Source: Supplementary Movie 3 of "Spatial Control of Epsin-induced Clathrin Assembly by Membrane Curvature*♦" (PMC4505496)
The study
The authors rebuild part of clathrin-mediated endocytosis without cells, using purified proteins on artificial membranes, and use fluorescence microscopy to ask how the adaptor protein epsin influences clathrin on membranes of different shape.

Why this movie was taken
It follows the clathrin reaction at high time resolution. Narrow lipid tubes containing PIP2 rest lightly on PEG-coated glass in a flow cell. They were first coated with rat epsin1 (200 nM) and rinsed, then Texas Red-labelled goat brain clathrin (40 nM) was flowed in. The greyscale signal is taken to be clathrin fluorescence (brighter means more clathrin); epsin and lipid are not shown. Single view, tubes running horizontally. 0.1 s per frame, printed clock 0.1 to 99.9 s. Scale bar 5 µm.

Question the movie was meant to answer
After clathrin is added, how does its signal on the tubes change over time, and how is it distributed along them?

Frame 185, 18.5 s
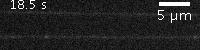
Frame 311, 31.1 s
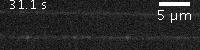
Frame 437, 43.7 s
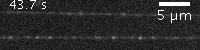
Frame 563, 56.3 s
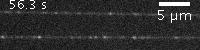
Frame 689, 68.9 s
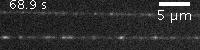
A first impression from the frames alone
The tube with more clathrin assemblies becomes progressively harder to move. Seen (notes and sheets): on the first tube the backward stroke at each reversal shrinks, from about 3 µm near 24-26 s, to 2.2-2.8 µm near 37-39 s, to 0.6-1.7 µm near 50-52.5 s. The assembly count rises from about two to eight or nine over the same period. The other tube, with only a few assemblies, still moves about 2.1 µm at the 50 s reversal. In the slow return between about 57 and 71 s its main spot goes about 6 µm, against about 2.5-3.7 µm for mobile spots on the first tube. Inference: clathrin assemblies may add drag or contact points that couple the membrane to the glass, or cross-linked coat may resist membrane flow. Clathrin would then change the mobility of the membrane it sits on. Reverse causality is equally possible: a tube touching the glass more often may both move less and nucleate more. A weaker drive alone would not explain why the two tubes differ at the same moment, but tube radius or length could.

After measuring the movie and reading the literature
Pushed membrane tube may be snagging locally
When a pulsing liquid flow pushes two clathrin-dotted membrane tubes back and forth, the dots on one tube travel less and less; this one tube has a nearly still stretch, which suggests a local snag, but neither the cause of the snag nor any role for clathrin was tested.

What could not be tested comes first. Glass contact, tube radius, membrane flow without clathrin and flow speed in this movie are all unmeasured, so no cause is established. Everything rests on two tubes in one movie.

What is seen: clathrin spots sweep left and are thrown back three times about 13 s apart, then drift right after about 56 s. Movie 3 has the same period and a vesicle in Movie 1 rocks every 13.2 s. The motion is a pulsing flow, as the authors say.

The first reader's measurement holds. On the lower tube strokes fall from 3.7 µm (one spot) to 2.6-3.3 µm (four) to 0.3-1.9 µm (seven). The upper tube falls less, to 2.4 µm (two spots), and from 50 s moves about twice as fast. Yet by 50 s the upper tube has almost as many foci (6 versus 7), only dimmer.

The reading that clathrin load makes a tube hard to move is not supported. The single brighter tube available, in Movie 3, moves faster at its third reversal, though display scale and reaction mix differ. Within the lower tube, focus brightness does not predict stroke (n=7), a weak test. After flow stops the lower tube settles faster than the upper (5.2±1.1 versus 11.0±2.3 s), whereas added drag alone should slow it.

A local snag is my leading reading, at about 50%. A new test by position finds one stretch, x=65-95, slowest of six in all four phases after 50 s, while the upper tube moves as a unit. A focus later stays fixed at x=94. Several results speak against this. Strokes had shrunk before any fixed focus appeared. The x=94 focus reached that place only near 56 s. The rest of the lower tube is slowed too. Distance from x=94 does not significantly predict stroke (p 0.22). In Movie 3 speed barely changes with distance from its fixed site, so the elastic-segment picture in my first draft is withdrawn.

Rivals remain. Tube diameters in the source vary widely, 63.3 ± 29.2 nm (Fig. 3C), so a difference in radius, length or end attachment is quite possible (25%). A fading flow may contribute (15%): the Movie 1 vesicle excursion falls 21-29% over ten pulses, in a separate run.

Whether clathrin makes a snag, or gathers where the tube is already held, is untested. The source already reports flow motion and reduced mobility on merging, and Fig. 5G shows fixed beside relaxing foci. Friction from protein scaffolds on tubes is published for BAR proteins. What is left, one slowed tube with one slow stretch, is most likely a handling effect of low interest.

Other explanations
A. Clathrin load adds uniform drag or resists membrane flow: about 10%. For: as load rises, stroke falls, and the brighter of 2 tubes moves less. Against: 1 of 1 brighter tube in another movie moves farther (Movie 3, excess 2151 versus 1112 at 57 s, display scaling and HSC70 condition differ; profile speeds 7.7-8.9 versus 1.0-4.8 px/s at the third reversal); focus brightness within the tube does not predict stroke (rho -0.32, p 0.48, n=7; too few to exclude a weak effect); tau is shorter, not longer.
B. Weakening flow as main cause: about 15%. For: 2 of 2 tubes shrink, Movie 3's focus shrinks, and flow ends near 56 s. Against: in Movie 1 the vesicle excursion is 14.0 px first, 12.0-13.5 to 101 s, then 10-11 (a fall of 21-29% in all, 10 pulses), but that is a separate run. It does not by itself make two tubes diverge.
C. Difference in tube radius, length or end attachment: about 25%. For: the source reports tube diameters of 63.3 ± 29.2 nm (Fig. 3C), a wide spread; longer tau with larger stroke on the upper tube also fits a longer or softer tube. Against: the ratio appears to grow with time and one window is locally slow, but early upper data are weak.
D. Clathrin foci create the snags: about 15%, included in the 50%. Foci end at fixed sites; order of cause and effect untested. In Movie 3 the fixed site is bright from the first foci.
E. Tracking error: does not explain the trend (tracks and profiles agree).

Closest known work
PMC4505496 (opened; source, nearest): same assay, flow-driven foci motion and lower mobility after merging. Left over: stroke shrinkage on one of two tubes and one locally slow window.
PMC5576516 (opened, passages): BAR scaffolds make friction and a diffusion barrier on tubes; same idea as the first reader's, different protein and force.
PMC3894945 (opened, passages): theory that anchored proteins resist membrane flow; flat cell membrane.
PMC6102267 (opened, passages): liquid flow drags proteins on bilayers; no tubes.
PMC6281616 (opened, passages): EHD1 scaffolds on membrane tubes cut the mobile lipid fraction ~50%; FRAP.

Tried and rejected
First kymograph used wrong rows for the lower tube, redone. Script crashed in a check, finished in a check. Movie 3 first-reversal track failed (2.6 px), replaced by peak position. Discarded as jumps: Movie 3 x=130 stroke (5.3 µm), an upper return of 9.1 µm, two upper relaxation fits (tau 69 s and non-converged), two Movie 3 fits (28.9 s and 6.9 s; one jumped, one hit the image edge). Two windows were noise in a check (lower x=155 at 24-26 s, upper x=35 at 37.5-39.3 s). The Movie 3 fixed site looked less steady by peak finding (sd 1.8-2.1 px at 34-65 s) because a mobile focus enters the window; windowed speed there is 0.0-0.5 px/s. Diffuse brightness as radius proxy: no trend. Earlier draft claims withdrawn: Movie 3 tau of 17 s as support, and stroke growing with distance from the fixed site.

